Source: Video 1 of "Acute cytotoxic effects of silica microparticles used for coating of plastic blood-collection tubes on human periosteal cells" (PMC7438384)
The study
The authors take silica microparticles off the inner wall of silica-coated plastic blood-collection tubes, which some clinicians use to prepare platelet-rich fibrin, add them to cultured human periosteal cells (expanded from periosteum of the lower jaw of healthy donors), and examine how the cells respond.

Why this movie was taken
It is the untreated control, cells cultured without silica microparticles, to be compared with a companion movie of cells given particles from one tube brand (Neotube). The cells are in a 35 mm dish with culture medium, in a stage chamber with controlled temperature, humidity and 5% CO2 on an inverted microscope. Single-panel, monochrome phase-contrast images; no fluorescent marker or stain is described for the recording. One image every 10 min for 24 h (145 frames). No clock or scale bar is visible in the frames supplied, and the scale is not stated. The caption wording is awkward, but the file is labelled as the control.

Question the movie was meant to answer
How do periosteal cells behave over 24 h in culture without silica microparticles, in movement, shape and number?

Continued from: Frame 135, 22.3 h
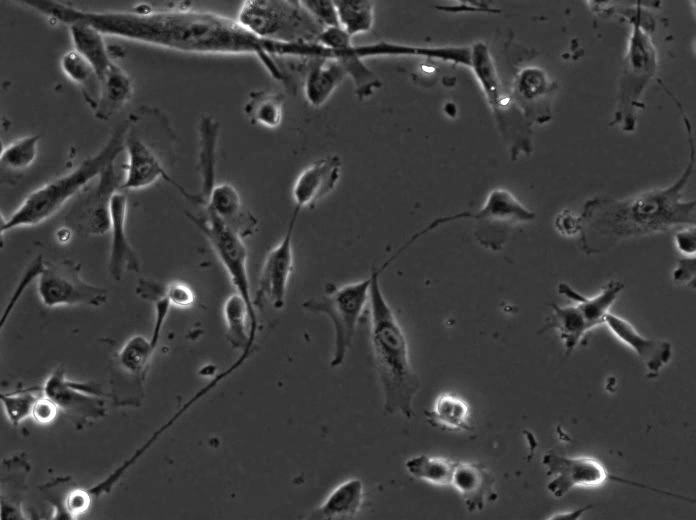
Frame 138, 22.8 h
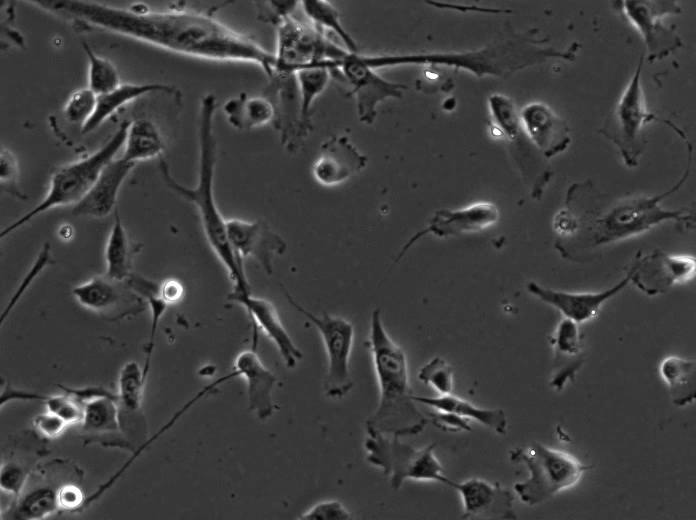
A lower-left periosteal cell completes mitosis: its sphere is two bodies by 22.5 h, and these begin to flatten by 22.8 h. The other lower-left sphere is still single, so its fate stays open. The slow pair on the ragged strand finally spreads by 22.7 h, about 40 min after splitting, so re-adhesion there was delayed rather than blocked.

Several contacts under tension give way. The link between the upper central cells parts by 22.5 h; the upper cell contracts, while the lower curls onto the long spindle and straightens alongside it. The lower-right cell loses its tail between 22.5 and 22.7 h, then broadens, probably because release relaxes its shape. The central strand frees its lower end by 22.8 h and stays with the upper-right cell, suggesting it may be that cell's own tail.

A neighbour slides down the long spindle's tail, modestly reviving the track idea, while at the top a long process fans its tip into a lamella.

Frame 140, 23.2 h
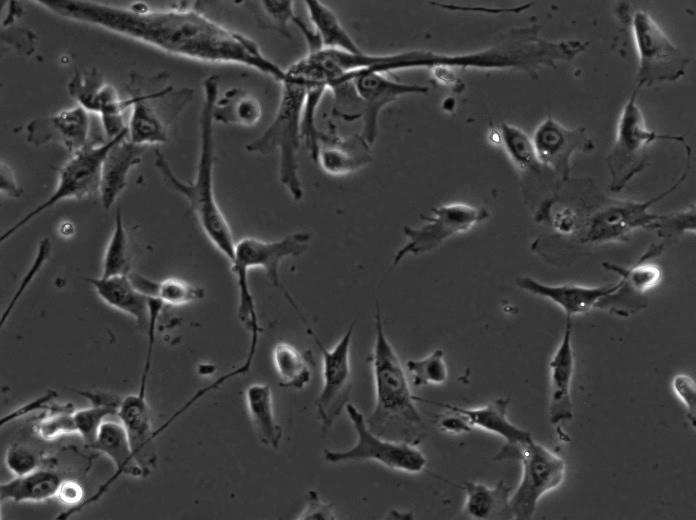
The periosteal cells spend this interval re-spreading and pulling apart; I see no clear new division. Below the branched cell on the right, a compact neighbour crawls away and becomes a long spindle in about 20 min, drawing their contact into a thin neck. This suggests its front advances faster than its rear adhesions release. Meanwhile the bright right-hand cell moves in against the branched cell's arm.

Re-adhesion continues elsewhere. The left-hand sphere at the strand's upper end becomes an oval with processes by 23.2 h; I see no split, so return from rounding is favoured. The lowest-left sphere stays single. An upper-left cell contracts by 23.0 h and is ragged and spread again by 23.2 h.

The cell at the upper end of the long lower-left strand leaves, yet the strand stays continuous with the central spindle's tail, so it probably belongs to that spindle. The neighbour sliding down that tail breaks free and contracts to a bright oval.

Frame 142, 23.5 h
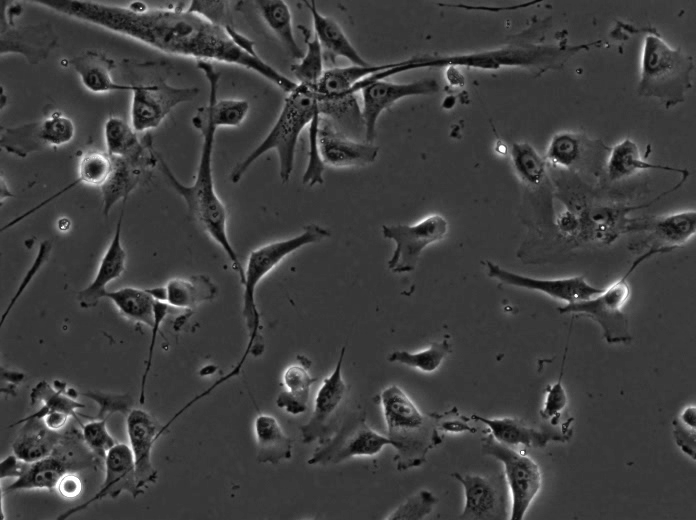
Another periosteal cell probably enters mitosis. In the upper-left group, the spindle still spread at 23.3 h is a bright sphere by 23.5 h, yet its long process persists as a thin strand. The body evidently rounds before its far adhesion releases; division is not yet shown.

Elsewhere, contacts under tension give way. The thin link below the long central spindle breaks by 23.3 h, and the cell it held elongates along a new front. Below centre, the triangular cell loses its tall process in the same ten minutes and becomes broad, consistent with recoil after adhesion loss. The central crawler draws its tail in and turns that end into a broad, ragged margin. On the right, the spindle leaving the branched cell contracts, while their neck thins to a thread.

Re-spreading continues: the bright right-hand cell fans out a lamella beneath the branched cell, and the bright oval beside the central spindle's tail grows a ragged margin. The lowest-left sphere is still single, so it could be arrested, detached or dying.

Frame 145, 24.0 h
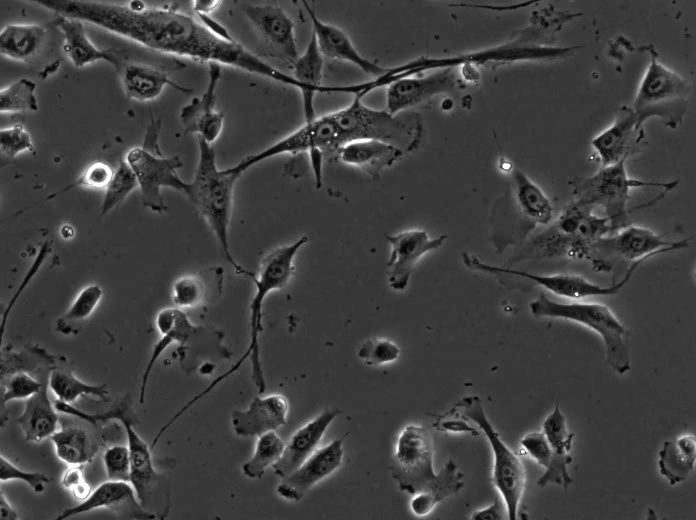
The periosteal cells end the control recording still crawling, with one uncertain division. The lowest-left sphere, single at 23.7 h, is a bright, lobed pair by 23.8 h; delayed division is possible, but blebbing or death would look similar. The upper-left sphere stays single as its strand thins.

Several cells give up side contacts and settle on one axis. In the upper centre, the multi-armed cell loses lower arms by 24.0 h and draws out between a left process and a broad right lamella. The two nuclei visible there could mean a binucleate cell or overlap. On the right, the bright cell slips free and elongates beneath the spindle, while the thread to the small cell below is gone by 23.7 h. The left-hand spindle parts from its neighbour and shortens to an oval, while that neighbour spreads a thin lamella.

Over 24 h, shapes stay reversible, contacts temporary and most roundings productive; division and immigration both raise cell number.

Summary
Periosteal cells crawl as single mesenchymal cells. A front protrudes and grips, the body follows, and the rear adhesions resist until the tail retracts or tears, probably under actomyosin tension. From a sparse, spread population at 0.0 h, they had moved from reshaping their ends to whole-body migration by 3.2 h. Groups formed and broke up repeatedly, as at 4.7–5.7, 9.7–12.2 and 13.2 h, so crowding came largely from movement. Shape was reversible: the very flat cell spread by 9.2 h, narrowed by 13.7 h and spread again.

To divide, cells pulled in their processes, became bright spheres, split, usually 30–70 min later, and often regained ragged lamellae within 10–30 min. Splits were seen by 2.5 and 9.0 h, then repeatedly from 15.3 to 22.5 h, including three by 22.0 h. Some roundings did not lead to a visible split: a few cells re-spread, and others, such as the upper-left sphere at 24.0 h, stayed unresolved.

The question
The movie answers movement and shape clearly, and number partly. Without silica, cells stayed motile to the end, made temporary contacts, and switched between spindle, branched, flat and rounded forms (0.0, 12.2, 19.0 and 24.0 h). The field went from about two dozen cells to roughly twice that. About fifteen clear divisions contributed, with spheres at 21.8 h and pairs by 22.0 h among the clearest. They account for only part of the rise; cells also crossed the field edges, so the rise is not a growth rate. Small ragged bodies without a visible nucleus look like shed cell pieces rather than unhealthy cells, and I cannot confirm any death. With one field and no scale, absolute speed and variability remain unknown, and this control alone cannot show any effect of silica.

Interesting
1. Most divisions came after 15 h, about thirteen against two clear ones earlier, and no other bright sphere that split inside the field was found between 2.5 and 15 h. More cells were present later, but probably not enough to explain this. Recovery from plating or a medium change, or partial synchrony, could. Confidence in the timing is good for this field, but divisions at its edges may be missed and one field cannot show a general pattern. Test: track lineages in several fields with a FUCCI cell-cycle reporter.

2. Untreated cells carry bright spheres, some for hours (0.0 and 12.2 h). They could be vacuoles, lipid or attached debris. Many particles in the companion movie are angular rods and clusters, but rounder ones could be confused with these spheres. I am sure they are present but unsure what they are. Test: stain lipid and lysosomes, and use labelled silica or elemental analysis.

3. Migrating cells leave whole pieces behind. One tail broke free by 13.7 h, lengthened, and was still on the dish at 24.0 h, and a ragged patch cast off by 5.8 h later contracted into a sphere without dividing. Such pieces may deposit membrane and adhesion proteins that other cells follow. Shedding is well supported; guidance is weakly supported. Test: label membrane, nuclei and paxillin, inhibit myosin or calpain, and compare paths near strands with chance.

